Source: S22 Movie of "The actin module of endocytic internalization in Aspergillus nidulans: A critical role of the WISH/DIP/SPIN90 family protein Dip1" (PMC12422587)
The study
The authors tag F-actin reporters and endocytic proteins with fluorescent proteins in living hyphae, the tubular cells that grow by extension at the tip. They film where these proteins are and how long they stay there, and test what happens when individual genes are deleted or inactivated.

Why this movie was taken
It is part of the basic description of the Arp2/3 complex, which makes branched actin. ArpC1, one of its subunits, is tagged with GFP at its own gene (green); no other marker is shown and no drug treatment or other mutation is stated. Single panel, live imaging, labelled 5 frames per second. The printed clock (min:sec.msec) runs from 00:00.000 to 01:59.600; the file has 479 frames, about 0.25 s of clock time per frame, so it may have been resampled. No scale bar is visible, and the caption does not say whether this is a single plane or a projection.

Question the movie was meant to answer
Where is ArpC1-GFP in the hypha, and how does its signal behave over time?

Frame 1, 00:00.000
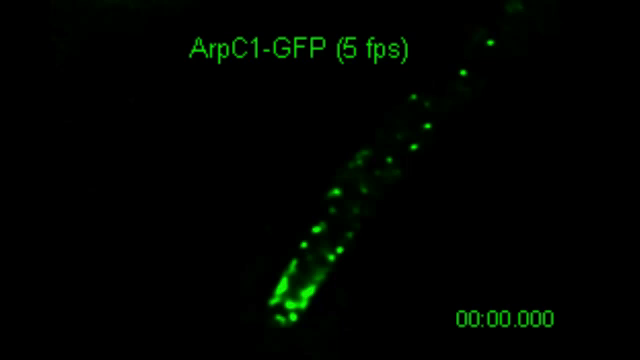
This hypha grows only at its tip. Secretory vesicles fuse at the apex to add membrane and wall-building enzymes, and in *A. nidulans* and related fungi a belt of endocytosis just behind it, the subapical collar, is known to recover excess membrane and recycle proteins back to the apex. Each endocytic site is a cortical actin patch, where Arp2/3 nucleates branched filaments that push the membrane inward against turgor. ArpC1 is a core subunit of Arp2/3, so its GFP signal reports where the complex gathers, though not actin itself. The movie asks where these patches form and how long each lasts; in yeast and other fungi the actin phase of a patch takes roughly ten to twenty seconds.

At this moment the hypha has concentrated Arp2/3 near its tip, where patches crowd and partly merge along both flanks, leaving a dark core between them, as expected for a cortical collar. A couple of patches sit still closer to the end, but without a membrane or wall marker I cannot place the exact apex. Further back, patches are separate and sparser, so endocytosis probably continues there at lower density. The dimmer patches may be assembling, disassembling or out of focus; one frame cannot tell, nor show whether the tip is growing.

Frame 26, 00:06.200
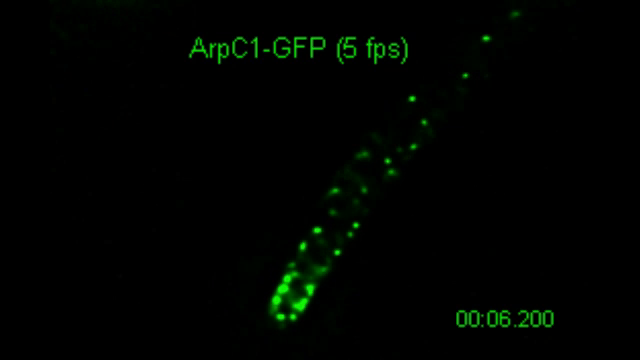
The hypha keeps its Arp2/3 collar in place while replacing the patches that make it up. Along the flank behind the collar, one of two neighbouring patches fades within about 3 s while its partner persists, and a new patch appears slightly further back within the first second. Deeper in the hypha, a patch disappears by about 2 s and another forms almost at the same spot about 2 s later, so a stretch of cortex may be reused quickly, though one patch leaving and re-entering focus would look similar. Within the collar, the merged signal on one flank resolves into separate round patches, and a patch just behind the endmost pair dims late, probably as Arp2/3 leaves finished sites.

Loss here probably reflects dismantling of the branched network after internalization, but no cargo or membrane is labelled. Many other patches stay nearly fixed throughout, so their lifetimes exceed 6 s. The endmost patches do not visibly advance, so growth cannot be judged yet.

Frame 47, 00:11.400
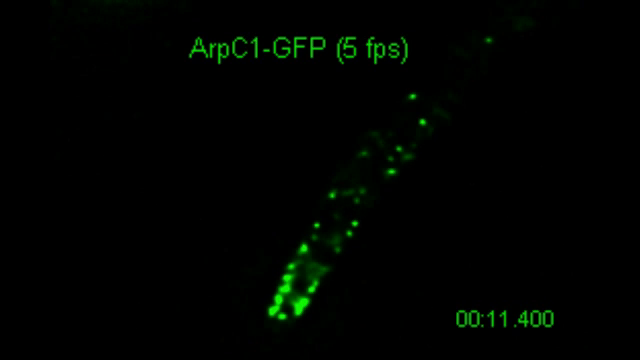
The hypha keeps turning over Arp2/3 sites, and the collar now gains and loses patches at its front edge. On one flank beside the endmost pair, a faint ArpC1 signal builds into a bright patch within about 2-3 s. Over the same period, one member of the endmost pair stops being distinguishable, having either disassembled or merged with the crowded opposite flank. Recruitment this fast fits local activation of Arp2/3 by nucleation-promoting factors, where new branches seed more branches, though these factors are not labelled here.

Behind the collar, one flank patch shifts slightly tipward as it fades over about 3 s, while a new patch appears just behind it. The shift may be a departing endocytic vesicle still carrying its actin coat, but movement along the cortex is also possible. A patch on the opposite flank fades mainly after 9 s. Loss is therefore staggered, so each site probably runs its own cycle. Several patches further back last the whole 5 s, and the front edge still shows no clear advance.

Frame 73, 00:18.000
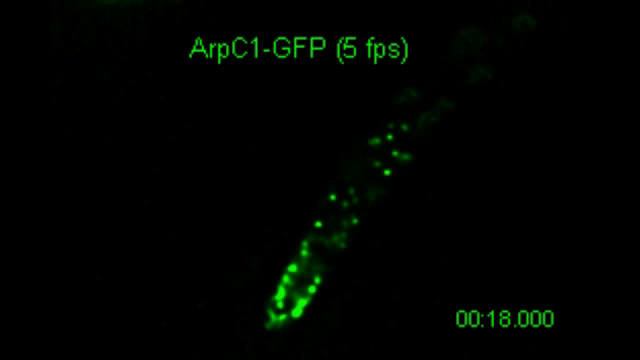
The hypha now places Arp2/3 ahead of the collar's earlier front edge. A faint ArpC1 signal appears beyond the endmost flank patch by about 14.6 s and becomes a dim, branched streak by 17-18 s, while that bright patch fades from about 15 s. The streak may be new sites assembling as the older one is dismantled, or the old patch's actin-coated material moving off. Its shape probably reflects several blurred patches, since individual Arp2/3 branches are far too small to resolve here. Sites farther forward could mean the apex has advanced, but one local change does not show growth.

At the collar's rear, one patch elongates and resolves into two by about 15.6 s, probably neighbouring sites separating or a second one assembling. Deep in the hypha, one flank patch blurs into haze within a second. Another first shifts slightly away from the tip, then reverses: from 14.6 to about 16 s it leaves the flank and runs tipward and inward by over half a hyphal width, still bright. Such a run fits an endocytic vesicle carrying its actin coat, although a site moving round the cortex is possible. Two flank patches persist throughout, so lifetimes remain uneven.

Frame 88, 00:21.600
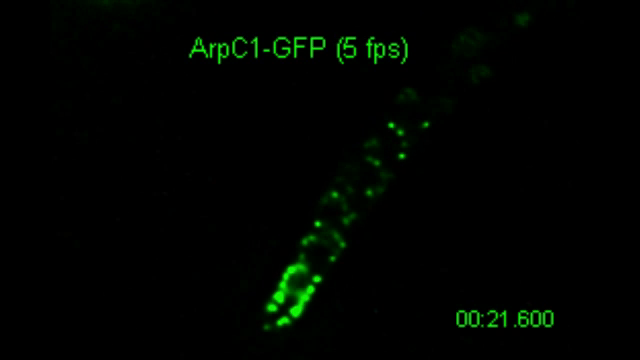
The hypha sorts the diffuse Arp2/3 at the collar's front into distinct sites. By about 19-20 s the branched streak has become a flank patch that then brightens, a second, elongated patch opposite it, and a faint endmost spot. This supports the earlier reading of several blurred sites assembling together. The endmost spot barely moves, so growth remains unproven.

At the collar's rear, one flank patch shifts tipward and stretches inward from about 20 s. By 21.6 s, ArpC1 signal forms an arc around a dark core. The arc may be patches on the curved cortex, or internalized, actin-coated material moving around an organelle; without membrane or organelle markers I cannot choose.

Behind the collar, a new flank patch builds over about 1-2 s. Deeper in the hypha, a bright patch drops to a faint blur within 0.8 s, by rapid Arp2/3 loss or movement out of focus. Two flank patches stay bright until 20 s; then the deeper one dims while its neighbour persists, again suggesting independent cycles.

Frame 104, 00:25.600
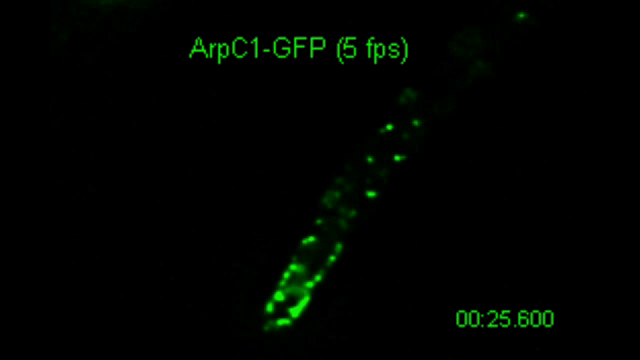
The hypha rearranges Arp2/3 within the collar and moves some of it across the cell. By about 22.4 s, ArpC1 signal bridges the flanks just tipward of the rear arc. The rear arc then shrinks to a flank patch with an inward stub, while the bridge sharpens into a thin arc by 25.6 s. Such rapid remodelling fits shifting patches better than a stable coat on one fixed organelle, but patches on the curved cortex and internalized material both remain possible.

Deeper in the hypha, one of two neighbouring patches crosses toward the opposite flank from about 23.6 s and merges visually with a patch there by 25.6 s, while its partner stays put. It may be an endocytic vesicle still carrying its actin coat, or a site moving around the cortex.

Elsewhere behind the collar, two flank sites brighten and elongate, probably by recruiting more Arp2/3, while a flank patch between them dims after 24.4 s. The endmost signal creeps forward by less than a tenth of a hyphal width, too little to call growth.

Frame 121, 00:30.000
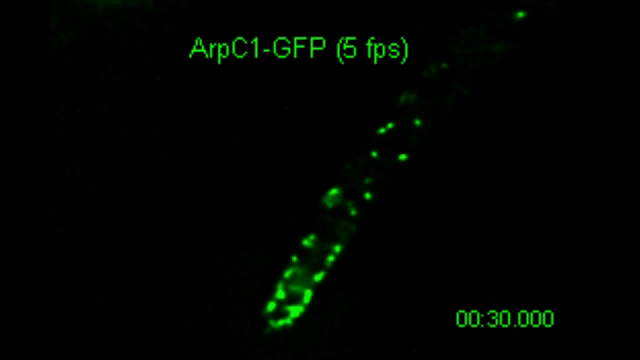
The hypha breaks the collar's internal arcs down while keeping Arp2/3 at the flanks. The rear patch's inward stub curves into an arc by 27.2 s and becomes haze by 28 s, while the thin arc tipward of it fades to a faint bar by 30 s. Such short-lived shapes further weaken the idea of a stable coat around an organelle; patches on the curved cortex passing through focus are probably enough to explain them. The long flank signal resolves into an oval patch and an inward-reaching one. The endmost signal becomes an irregular band, now about a fifth of a hyphal width ahead of its position at the start, through slow growth or recruitment farther forward.

Behind the collar, two neighbouring patches become one elongated patch between 27.2 and 28 s, by merging or by loss of one. On the opposite flank, a new patch builds over about 2 s.

Deeper in the hypha, the patch that crossed the cell and its partner at the flank stay fused and round up into one compact site. The elongated flank patch just tipward of them resolves into two spots at 26.2-26.8 s and then closes up again, so it probably held two overlapping sites. Across the cell, a diffuse cluster concentrates Arp2/3 into a brighter spot over about 3 s, probably a site assembling or entering focus.

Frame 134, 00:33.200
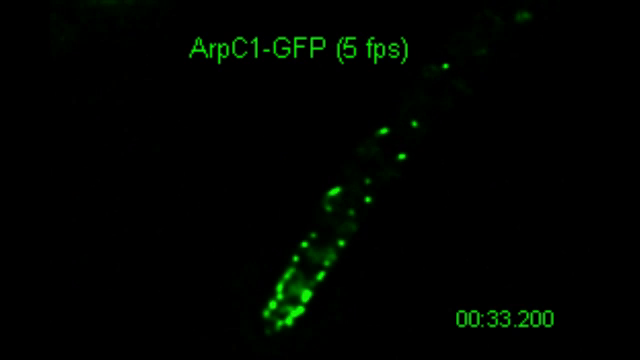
The hypha breaks up its merged endmost Arp2/3 band into distinct sites by 33.2 s. Signal thins on one side, leaving separate patches on the other and a small new flank patch beside the persisting oval one. This looks more like staggered loss and assembly than one continuous tip structure, and the endmost signal still does not advance. The faint internal bar dissolves into haze, again consistent with cortical patches passing through focus.

Behind the collar, a clustered signal resolves into two sites within about 0.4 s, too quickly to need new assembly; they probably just moved apart. On the opposite flank, one patch drifts away from the tip while its neighbour dims.

Deeper in the hypha, a flank patch holds until 31.4 s, then drops to haze by 32.2 s, by rapid Arp2/3 loss or movement out of focus. A nearby pair becomes one elongated patch, while farther back a faint site brightens over about 2 s and the most distant patch fades after 32 s. Sites far from the collar therefore also turn over independently.

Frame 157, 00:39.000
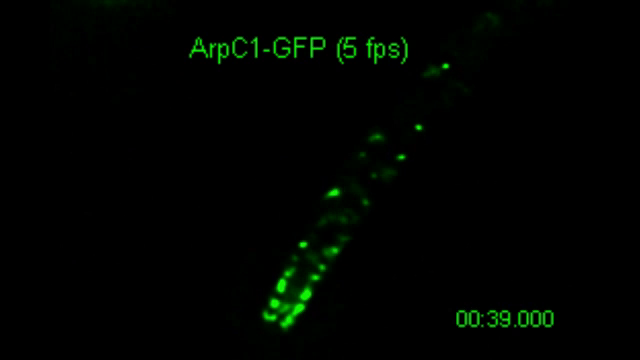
The hypha clears Arp2/3 from between the collar's front flanks. The endmost patches form a nearly continuous band by about 35-36 s, which separates into a curved patch on one flank and an elongated one opposite by 38-39 s. The faint foremost spot is also lost. Such a gap would fit an endocytosis-poor apex, but the earlier band shows it is not fixed, and there is still no clear advance. On one flank, a string of small patches gives way to a compact oval patch by about 36 s, through merging or uneven loss and recruitment. The opposite elongated patch lasts until 38 s, then resolves into two dimmer spots.

Behind the collar, a faint flank site sharpens at 35-36 s, wobbles along the cortex, and is gone by 39 s: a brief recruitment-and-loss cycle, or a passage through focus. Its elongated neighbour persists throughout. Deeper, a long-lived patch collapses to haze between 36 and 37 s, whereas another dims gradually, so loss differs in speed as well as timing.

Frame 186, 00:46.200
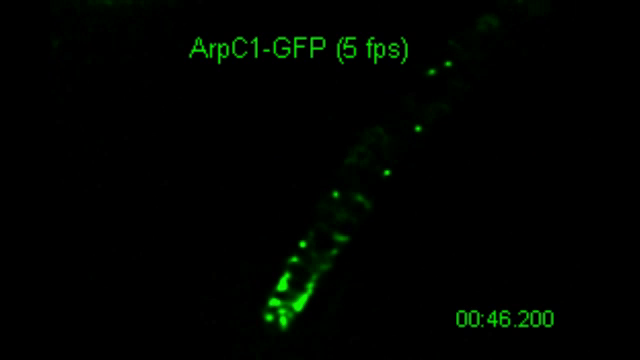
The hypha packs Arp2/3 into one continuous stretch along a collar flank. Two separate bright patches join by about 41-42 s, and by 46.2 s the signal is a wedge tapering rearward into a thin tail, where two discrete patches had faded by 43.6 s. Crowded, partly resolved sites probably explain this better than an actin cable, since Arp2/3 makes branched networks. Small spots now occupy the space between the front flanks, so the gap seen at 39 s was temporary. The front still does not advance.

On the opposite flank, a faint site strengthens by 42.4 s and persists, while the patch behind it stays bright throughout.

Deeper in the hypha, a spot appears by 41.4 s, shifts slightly tipward and is gone by 45 s. Another fades gradually by 45 s; tipward of it, lingering haze condenses into a sharp spot by 46.2 s, through recruitment or movement into focus. An elongated patch meanwhile shrinks to a round one, consistent with partial Arp2/3 loss or one of two overlapping sites ending.

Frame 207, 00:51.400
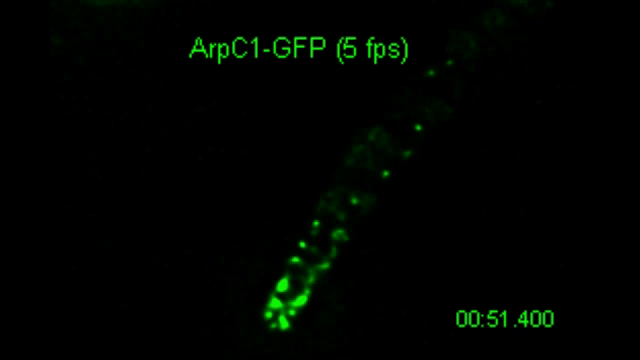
The hypha resolves the collar's continuous flank signal into separate Arp2/3 sites, then strings signal along that flank again. The wedge's thin tail becomes a bright round spot and smaller neighbours by 47-48 s, while the wedge shrinks to a compact oval. By about 51 s a thin, wavy strand joins the spots and runs nearly two hyphal widths back. Crowded patches explain the first change, but a linear actin structure carrying Arp2/3 is not excluded for the second. The opposite flank patch loses its rearward tail by about 49 s, probably as an overlapping site ends. The small spots between the front flanks merge into a bar, and a new endmost spot appears from about 50 s, barely ahead of the old front.

Behind the collar, two flank patches persist throughout; the rearmost has held ArpC1 since it separated from a neighbour at about 30.5 s. Over 20 s is longer than the usual actin-patch range, so it may be a slow site or successive sites at one place. Beyond them, one patch fades over 3 s while a new one between it and the pair builds over about 2 s. Across from that, an elongated patch becomes a small ring by 51.4 s, either clustered sites or an actin-coated compartment.

Deeper still, a new spot appears by 50.4 s, and the most distant pair dims one after the other, keeping turnover staggered.

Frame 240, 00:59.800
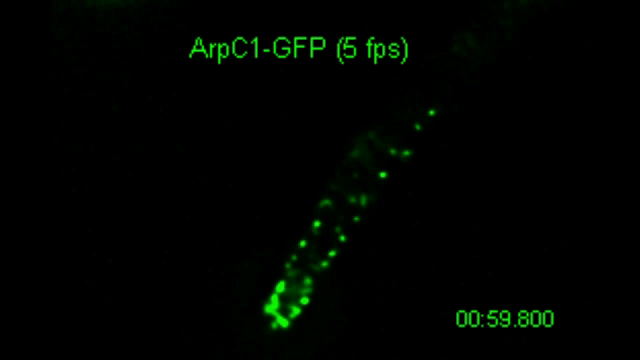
The hypha completes several patch cycles here, and one can be timed. In the flank pair behind the collar, the patch nearer the tip, which passed half brightness at about 42 s, falls below it at about 59 s and is replaced by two small spots. If it was one site throughout, Arp2/3 stayed about 16 s, within the usual actin-patch range. An earlier patch had built and faded at nearly the same place between about 29 and 37 s, so this cortex may be reused. Its rearward neighbour remains, dimming around 53-55 s and recovering; it has now lasted nearly 30 s if never replaced, so it may be a slow site or successive sites at one place.

Across the cell, the small ring resolves into two spots by 53 s, one of which later fades, favouring clustered sites over a coated compartment. Tipward of them, the thin strand breaks into separate patches.

In the collar, one flank's large patch shrinks to a round site with dim remnants, while the other flank's patches join the endmost signal, still without advance. Deeper, the most distant pair disappears by 54 s, and a new site nearer the tip brightens from 57 s.

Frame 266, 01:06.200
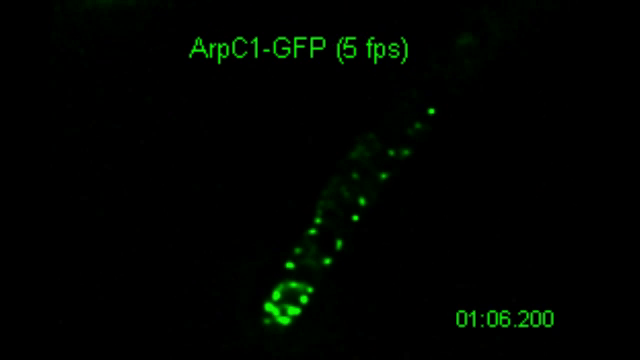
The hypha gathers Arp2/3 into an arc across the rear of its collar. Haze between the flanks brightens from about 62 s, forms a broad crescent by 64 s and sharpens into a thin, beaded arc joining the flanks by 66.2 s. The beads favour neighbouring sites on the curved cortex, coming into focus or recruiting Arp2/3, although a coated internal compartment is not excluded. Meanwhile one flank's chain smooths into a bar and then shortens to a rounder patch, and the joined endmost signal separates without advancing.

Behind the collar, the long-lived flank site shifts tipward by 62 s and dims from 65 s, about 35 s after it separated from its neighbour; its late movement could be internalization, or a neighbour taking over. Of the two small spots tipward of it, one strengthens within 1 s and persists. Deeper on that flank, one patch stretches and resolves into two, while another sharpens briefly and fades by 63 s. Across the cell, a faint site brightens over about 3 s while a neighbouring pair becomes one patch, so recruitment and loss remain locally timed.

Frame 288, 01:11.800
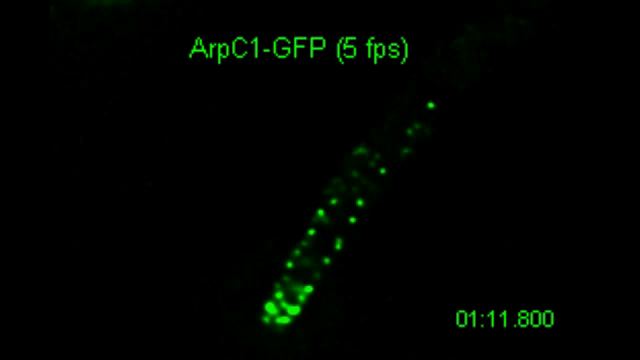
The hypha dismantles the rear arc of its collar unevenly, while one ArpC1 spot runs back along the cortex behind it. The beaded arc thins by 68 s and breaks near one flank by 69 s. Its remaining haze fades inward, while ArpC1 concentrates in a brighter patch at the opposite end. Piecemeal loss again favours crowded, independent patches over a single coated compartment. The endmost signal has not advanced.

Behind the collar, the bright flank patch stretches and splits into two spots by 68 s. One stays put; the other moves about a third of a hyphal width away from the tip in roughly a second and stops by 69 s, close to where the long-lived site was fading. The run fits an endocytic vesicle leaving with its actin coat, although a site sliding along the cortex is possible. The two weak spots there from 69 s are this arrival and one that condenses from haze just behind it, so they do not show fresh recruitment at the old site. Deeper on that flank, a patch builds over about 2 s and persists, and another appears by 71.8 s.

The four sites across the cell stay bright throughout, whereas deeper haze condenses by 70 s and then weakens.

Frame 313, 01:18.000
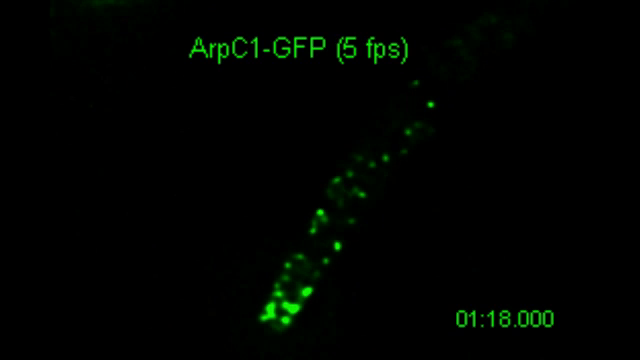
The hypha ends several flank sites behind its collar at different times, although all four across the cell were bright at 71.8 s. The rearmost shifts slightly away from the tip, the next dims from about 74-75 s to a faint spot, the third rounds up from a two-lobed shape and stays bright, and the one nearest the tip dims late. Neighbours with similar signal can therefore be at different stages of their cycles.

On the opposite flank, the two weak spots left near the long-lived site merge into a bar by 73 s, which gives way to a sharper spot slightly tipward and inward by 75-76 s and weakens again by 78 s. This could be renewed Arp2/3 recruitment, but one of the spots had only just run in from nearer the tip, so moved material explains it as well.

Within the collar, the rear haze clears by 75 s, a flank patch joins the small endmost spot, and the endmost bar shrinks to a round site without advance. Deep in the hypha, haze resolves into separate spots, while the distant bright site persists.

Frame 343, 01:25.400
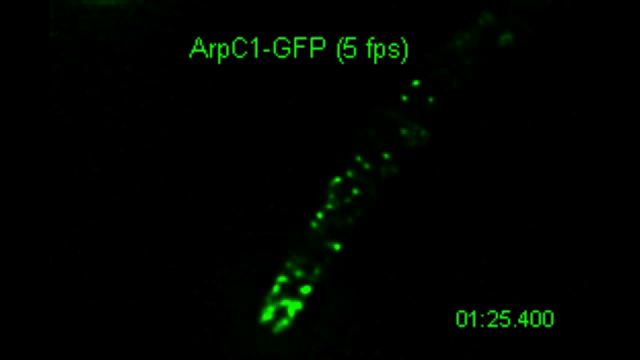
The hypha renews collar flank sites by recruiting Arp2/3 where signal was weak. Behind the large front patch on one flank, small dim spots give way to two bright elongated patches by about 82-83 s, while the oval patch opposite stays bright throughout. The collar's rear arc dissolves by 79 s, and its haze condenses into an inner spot by 83-84 s, through recruitment or movement into focus. The round endmost site lengthens into a bar late in the interval. Its outer end fills a zone that already held faint signal, so this suggests local assembly rather than proven tip growth.

Behind the collar, a three-spot cluster loses its inward member by about 83 s while the other two persist. Deeper, a hazy ring resolves into separate spots by 85.4 s, again favouring clustered cortical sites over a coated compartment. Farther back, an isolated site that was faint at 78 s builds to near full brightness by about 82 s, slower than many. Its persistent neighbour dims from about 83 s as another site appears by 84 s, so turnover remains unsynchronized.

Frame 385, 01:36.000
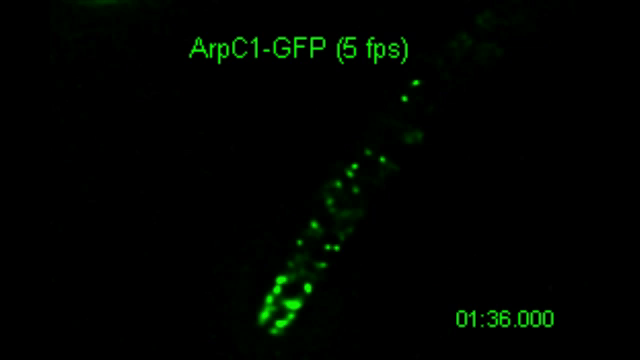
The hypha holds much of its collar in place while resolving crowded Arp2/3 into smaller sites. The two flank patches that formed by 82-83 s and the oval one opposite remain throughout. The pair has therefore lasted about 13 s if not replaced, within the usual actin-patch range. The branched signal between the flanks contracts into a compact bar, and the endmost bar becomes a row of patches that ends about a tenth of a hyphal width farther forward. The foremost signal now lies about a third of a width beyond its starting position, which makes slow tip growth more likely, although forward recruitment alone could shift it.

Behind the collar, one flank site resolves into two spots by 90.8 s, blurs together at 94.2 s and separates again, so these are probably mobile neighbours rather than a repeated cycle. Two new sites, one on each flank, strengthen from about 92 s, extending recruitment into sparse cortex. Farther back, one spot drifts away from the tip and dims from 92 s while its neighbour shifts tipward, so these movements share no common direction. In the distant trio, one fades by 90.8 s while the other two persist.

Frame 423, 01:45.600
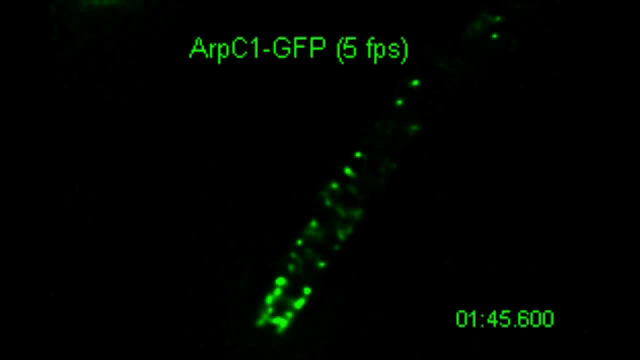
The hypha keeps its collar in place while Arp2/3 shifts from between the flanks to one side. The inner bar narrows from about 99 s and becomes an oblique flank patch by 105.6 s, again favouring separate cortical sites over a fixed internal structure. The endmost row fuses into a branched patch without advancing, while the front patch on the opposite flank dims. The oval patch remains; if never replaced, it exceeds 35 s, so successive or overlapping sites are likely.

Behind the collar, one of a close pair is lost by 99.2 s and its partner fades over the next several seconds, whereas two sites across the cell persist. Deeper, a loose ring loses its far-side spot by about 101 s, leaving a row along one flank, where two spots become one brighter site by 104 s.

Farther back, one spot flares at 99.2 s and is haze by 100.8 s, probably by crossing focus. Of the distant pair, now about 22 s and over 25 s old, the younger shifts tipward late. The older is isolated and has stayed nearly constant, so a long Arp2/3 stay need not come from overlapping neighbours. Beyond them, two sites sharpen from haze by 105.6 s, so patches can form far from the tip.

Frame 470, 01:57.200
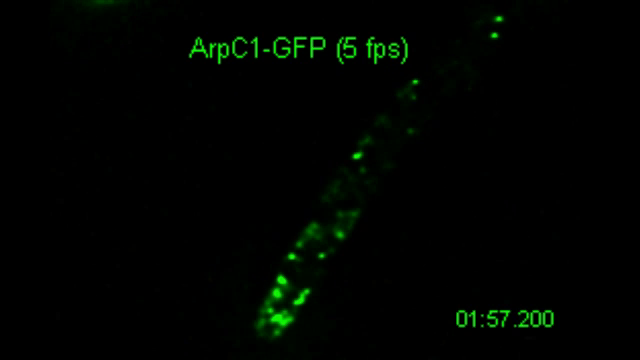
The hypha keeps its Arp2/3 collar at the tip while the sites composing it change. The oblique flank patch breaks into a chain of spots by 113-115 s and becomes a kinked bar by 117.2 s, strengthening the case that long-lived "patches" can be overlapping sites. On the other flank, the rear oval patch persists while two close neighbours give way to a rounder patch. The endmost signal reorganizes into an irregular cluster whose dim edge lies further forward. Over almost two minutes the collar as a whole has moved about two-fifths of a hyphal width while sites far behind stayed put, so slow tip growth is now the likelier reading.

Behind the collar, one flank site builds over about 4 s and persists. Across from it, a spot blurs at 109.6 s and sharpens again by 111.6 s, probably by crossing focus. Deeper, one bright flank site leaves its place at about 108.4 s, runs nearly a hyphal width away from the tip in just over a second, passes its neighbour and stops behind it, as an actin-coated vesicle might. The two draw together by 115 s. Two flank spots dissolve into haze by 117.2 s.

Of the distant pair, one blurs by about 107.6 s and briefly sharpens again near 112 s; the other remains, dimmer, after more than 35 s. The two sites beyond it have lasted over 11 s, showing sustained Arp2/3 recruitment far from the tip.

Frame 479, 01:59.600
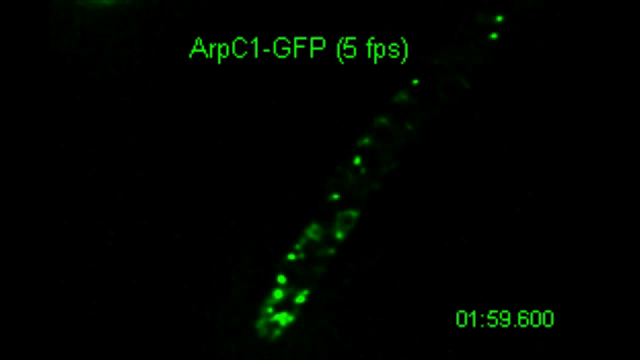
The hypha ends the movie still replacing individual Arp2/3 sites within a stable overall pattern. In the collar, the kinked bar resolves into a compact patch with a small rearward spot, again consistent with overlapping sites, while the two rounded patches opposite persist and the dim endmost cluster holds its more forward position.

Behind the collar, one flank spot fades to a faint streak by about 118.6 s, while the patch across from it stays bright. Next to them, signal that had lingered on one flank for nearly 20 s closes into an outline around a dark core; its slow change contrasts with the earlier short-lived rings, so an internal compartment is harder to dismiss here. Deeper, haze gives way to a sharp spot between 119.0 and 119.6 s, faster than the 2-4 s build-ups seen earlier, so movement into focus may contribute as well as recruitment. Another patch rounds up and shifts slightly tipward. The isolated distant site has now kept its ArpC1 for about 40 s, and the two beyond it for about 14 s.

Overall, ArpC1 is densest near the tip but also forms dynamic patches far behind it. Independent turnover best fits cortical endocytic sites. The collar's forward shift points to slow tip growth, though neither the apex nor internalization is directly shown.

